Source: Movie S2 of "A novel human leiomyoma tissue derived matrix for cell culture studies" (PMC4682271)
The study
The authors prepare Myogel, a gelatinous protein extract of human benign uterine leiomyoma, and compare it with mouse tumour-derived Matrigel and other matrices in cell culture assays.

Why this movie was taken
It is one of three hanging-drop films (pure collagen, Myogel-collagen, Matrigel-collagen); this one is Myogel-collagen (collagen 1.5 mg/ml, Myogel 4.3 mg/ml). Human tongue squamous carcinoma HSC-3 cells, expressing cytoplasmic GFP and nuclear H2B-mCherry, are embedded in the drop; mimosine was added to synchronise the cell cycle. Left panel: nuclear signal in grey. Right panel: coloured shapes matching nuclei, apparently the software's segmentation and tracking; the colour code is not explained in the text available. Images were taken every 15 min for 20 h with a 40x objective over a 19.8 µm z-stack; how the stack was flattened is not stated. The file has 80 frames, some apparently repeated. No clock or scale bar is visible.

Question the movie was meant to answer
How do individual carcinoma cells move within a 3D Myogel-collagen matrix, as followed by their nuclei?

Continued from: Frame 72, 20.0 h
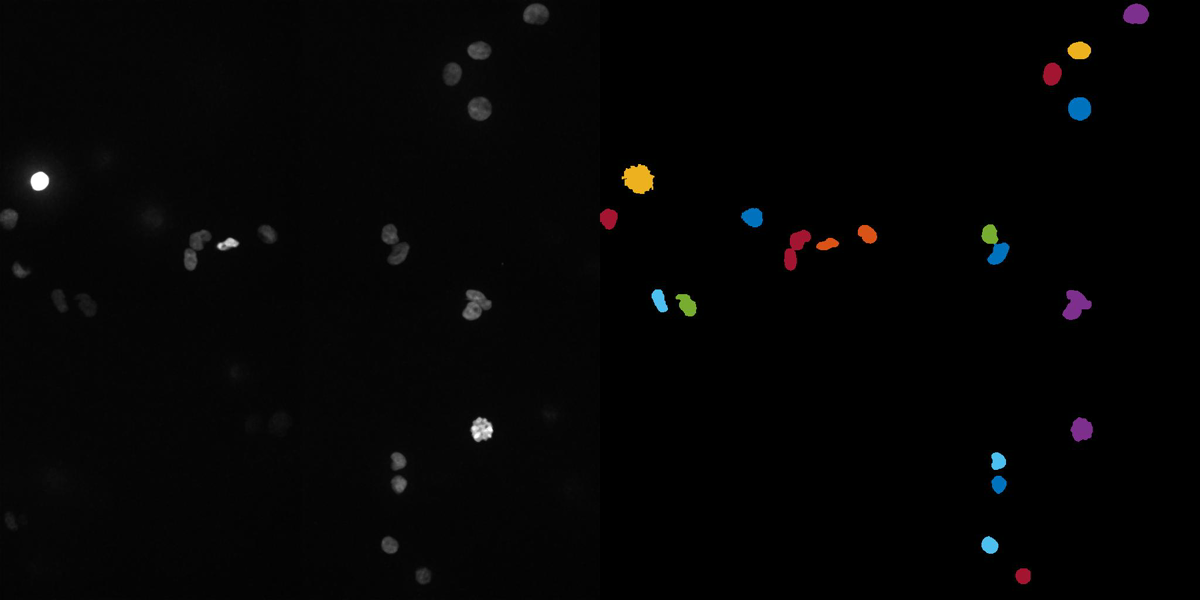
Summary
HSC-3 carcinoma cells migrate and divide inside a Myogel-collagen gel, and H2B-mCherry reports both through their nuclei. Cells in such gels generally pull on fibres and drag a stiff nucleus along. Here movement was uneven and intermittent: some nuclei crossed several diameters, paused or reversed, while others barely shifted for hours. Crescent, teardrop and pear shapes appeared, and several later rounded up, suggesting reversible deformation.

Division continued despite mimosine. Chromosomes separated at about 0.8 h (two cells, one faint), 2.3, 5.6, 7.0, 9.3 (a very dim cell), 11.5, 12.4, 14.1 and 19.2 h (two cells); a division in the top group near 6.2 h is possible. The cell in prometaphase at 20.0 h forms two daughters three frames later. Early dividers took about half an hour from compaction to segregation, the central cell about 2.5 h. The left-edge cell condensed from about 6.2 h and never divided. Another central nucleus collapsed by 17.7 h, probably dying. Times follow the labels; all 80 frames differ, so at the stated 15-min spacing true times are about 11% shorter, and eight frames follow the last note.

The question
This movie answers the question partly. HSC-3 cells move individually, with short runs, pauses, turns and close passes, rather than advancing together. The 2.3–2.8 h frames show a five-diameter run, 15.8–16.9 h one of about seven; 9.3–11.0 h shows uneven speed and a reversal; 14.1–20.0 h shows the upper-right cells gathering, separating and turning back. The condensed left-edge body shifted only about 0.7 nuclear diameter between 7.9 and 18.0 h, so gel drift cannot explain these runs. Isolated nuclei stepped a median of about 0.3 diameter per frame here, 0.2 in the pure-collagen film and 0.06 in the Matrigel-collagen film. If the frame intervals match, motility is highest with Myogel, in line with reports that cancer cells move faster in Myogel than in Matrigel in other assays (PMC5717437); but this is one film per gel, with few cells. Invisible bodies and fibres hide protrusions, traction and matrix digestion, and movement in depth and label swaps limit individual speeds.

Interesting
1. Mitoses are spread across the film, and the pure-collagen film also shows divisions. Mimosine's block may be incomplete, reversed or poorly synchronising in the gel. That division continues is certain; the reason is not. A FUCCI reporter and EdU pulse, with and without mimosine, would test this.

2. The left-edge cell has two lobes at 4.8 h, condenses them together and is a smooth ball from 7.9 h to the end. A binucleate or tetraploid cell may have failed mitosis and died. Lasting condensation is clear; its cause is a guess. Tubulin and membrane labels, with caspase and viability reporters, would separate arrest from death.

3. Sisters differ. The faint central daughters stay adjacent from 1.1 h and the right-hand daughters from 11.5 h, turning in contact to the end, whereas the first lower-right daughters were two diameters apart within about 2 h and the lower-left daughters part within an hour. Adjacent daughters also occur in pure collagen, so Myogel is not required. Persistent adhesion, an intercellular bridge or local confinement could hold them. E-cadherin and midbody imaging, bridge cutting and varied gel density would distinguish these.

